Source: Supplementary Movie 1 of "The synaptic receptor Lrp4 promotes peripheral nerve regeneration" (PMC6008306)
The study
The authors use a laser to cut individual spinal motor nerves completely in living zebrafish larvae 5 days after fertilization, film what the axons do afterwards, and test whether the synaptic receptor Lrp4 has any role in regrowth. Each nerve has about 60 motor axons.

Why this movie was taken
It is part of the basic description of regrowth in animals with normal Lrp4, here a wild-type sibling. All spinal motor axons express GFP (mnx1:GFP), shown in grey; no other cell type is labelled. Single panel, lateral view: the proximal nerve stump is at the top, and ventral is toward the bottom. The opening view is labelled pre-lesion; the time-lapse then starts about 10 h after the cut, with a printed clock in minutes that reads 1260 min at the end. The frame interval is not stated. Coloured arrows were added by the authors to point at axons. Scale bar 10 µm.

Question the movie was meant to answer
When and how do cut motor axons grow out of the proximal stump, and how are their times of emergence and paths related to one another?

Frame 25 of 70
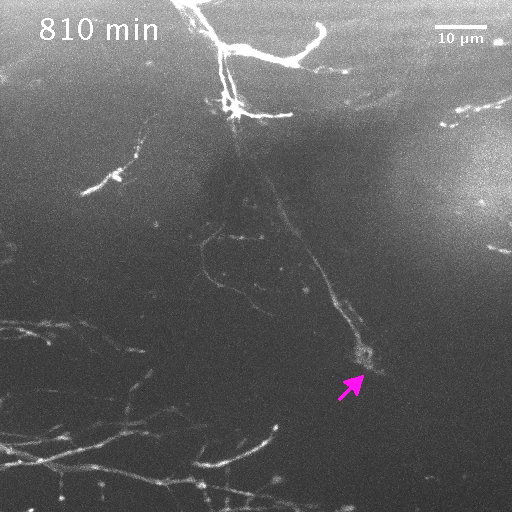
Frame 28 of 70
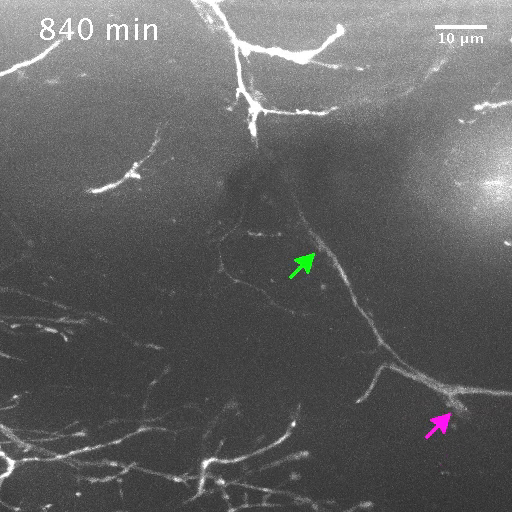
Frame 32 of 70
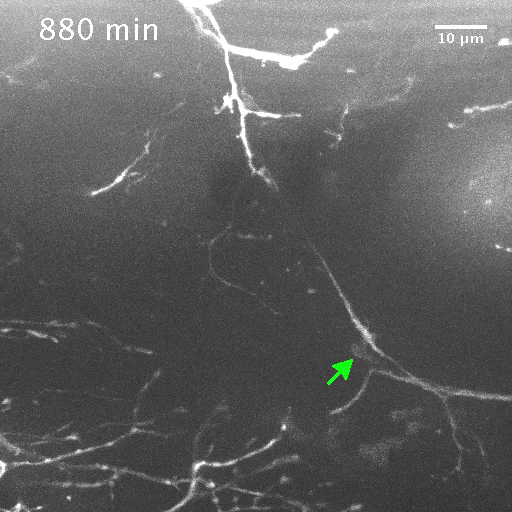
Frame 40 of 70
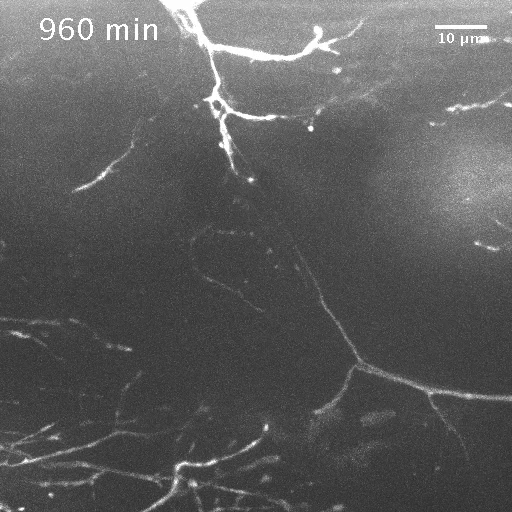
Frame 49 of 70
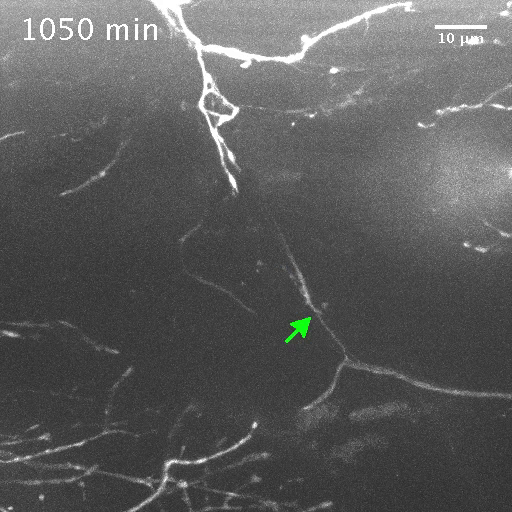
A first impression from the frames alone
The first 'follower' front may be a bulge travelling along an existing axon, because the shaft is thin again after it passes. Seen: a thick, frayed front moves down the pioneer's shaft (frames 26-32) and turns onto the strand (frames 34-36). By frames 36-42 the shaft behind it is again a thin, dim line, much as before, and no lasting new branch remains. A second axon should leave a thicker or brighter shaft, as the last front does (frames 66-70). Known: growth-cone-like actin waves can travel along existing neurites in cultured neurons. Inference: some fronts read as new axons could be pulses of cytoplasm or actin in the pioneer itself, so counting fronts could overcount emerging axons. A very thin trailing axon, or a depth change, remains possible.

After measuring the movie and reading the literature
Nerve 'follower' front leaves no lasting brighter trail
In one regrowing fish nerve, the first of three moving fronts counted as new axons passes along the first axon and leaves that stretch no brighter than before, so this movie cannot show whether a new axon or a travelling swelling went by.

The deciding test, labelling the two possible axons in different colours, cannot be run on this material. What follows concerns 1 of 3 annotated follower fronts, in one nerve.

After a motor nerve is cut, one axon crosses the gap and others are said to follow along it. The first reader doubted the first follower, because the pioneer's shaft looks thin again once the front has gone.

The front is genuine. A peak of GFP moves steadily down the shaft over seven frames at about 0.45 um/min. Eight to twelve frames later, signal across most of the shaft is about half its level before the front arrived, for instance 123 before, 498 at the peak and 64 after. The method can detect a new axon: the second front leaves a two- to three-fold rise and a second visible line. The third front has too little follow-up, and near the stump it leaves no rise either.

Two details pull in opposite directions. The front spreads sideways, touches the transverse strand, and afterwards the shaft meets that strand at a new point, as expected of a growth cone. At the branch point, signal then rises both along the strand and in the pioneer's earlier ventral branch, and fades in both, as a pulse in an existing axon might. Reference areas show that this is not a focus change; but a third fibre also rose briefly earlier, so the pulse is not confined to the pioneer.

The reader's test does not settle the matter. The shaft falls below its own earlier baseline and the ventral branch dims too, so the pioneer itself thinned or moved in depth, and adding a thin axon need not raise the total. In Movie 2 a single mKate-labelled axon's trail fades close to background while a red body nearby holds steady; depth remains possible. None of four other movies shows a completed passage.

The paper reports this front as follower 1 and, in what was read, does not discuss the alternative. Growth-cone-like waves that widen neurites are known in culture, about five times faster; small travelling swellings occur in zebrafish sensory axons.

My judgement, which is inference: a thin follower growth cone is most likely (55%), with a wave in the pioneer a serious rival (30%). Even then, it would change one count in one nerve; the mKate experiment still supports the existence of followers.

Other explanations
1. Growth-cone-like wave or cytoplasmic pulse in the pioneer itself, about 30%. FOR: no lasting step-up in the shaft; the pulse appears in the ventral branch and along the strand within 1-2 frames of their junction, then fades in both. AGAINST: actin waves in cultured neurons run at 2-3 um/min, about five times faster; this GFP is not an actin reporter; the lateral excursion and lasting re-routing suggest a motile tip; a brief rise in a third fibre means the pulse is not confined to the pioneer's arbor.

2. A second growth cone that later withdrew, or thinned out of view, about 8%. AGAINST: no tip is seen coming back along the shaft.

3. Depth or focus change only, about 7%. FOR: jump at f27-28; the bright stump axon looks cut off abruptly. AGAINST: the peak moves smoothly over 7 frames and reference areas stay nearly level. Depth can explain part of the dimming but not the moving front.

4. Bleaching alone is rejected: references fall by 0-20%, and shaft signal rises again with front 2.

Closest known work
Nearest opened: PMC4805541 (passages): in cultured multipolar neurons, actin waves transiently widen the neurite, with a volume marker raised in and behind the wave, and the changes fade. Same: a transient swelling moving along an existing process. Differs: culture, actin label.
PMC5741660 (passages): growth-cone-like waves at 2.2 um/min in cultured hippocampal neurons; similar look, about 5x faster.
PMC12114523 (passages): zebrafish touch-sensory axons in vivo show 'traveling pearls' and segment widening; same animal, but uninjured, small and over short distances.
PMC6008306 (source): the same front, read as follower 1, identity not tested by shaft signal.
PMC6396928 (passages): zebrafish motor nerve regeneration, growth cones extending and retracting; no waves in the passages read.
PMC5372798: search abstract only.
Left as new: only that one annotated follower front, in one regenerating nerve, leaves no measurable lasting signal in the shaft.

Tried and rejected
The first reader's comparison with front 3 was down-weighted (too little follow-up); front 2 is the fair positive control. My earlier claim that the left side branch was unaffected was checked frame by frame and dropped. Whole-image drift tracking was unreliable, so the shaft was traced frame by frame. The Movie 2 kymograph is used only near y260-380 because drift correction jumped in early frames. Automatic scale-bar detection failed twice and was replaced by a check. Tracing at f20-21 was wrong, so pre-front values mostly use f22 onward. Strand values near x395-415 after about f54 are unreliable because the strand splits there and arrows are masked.

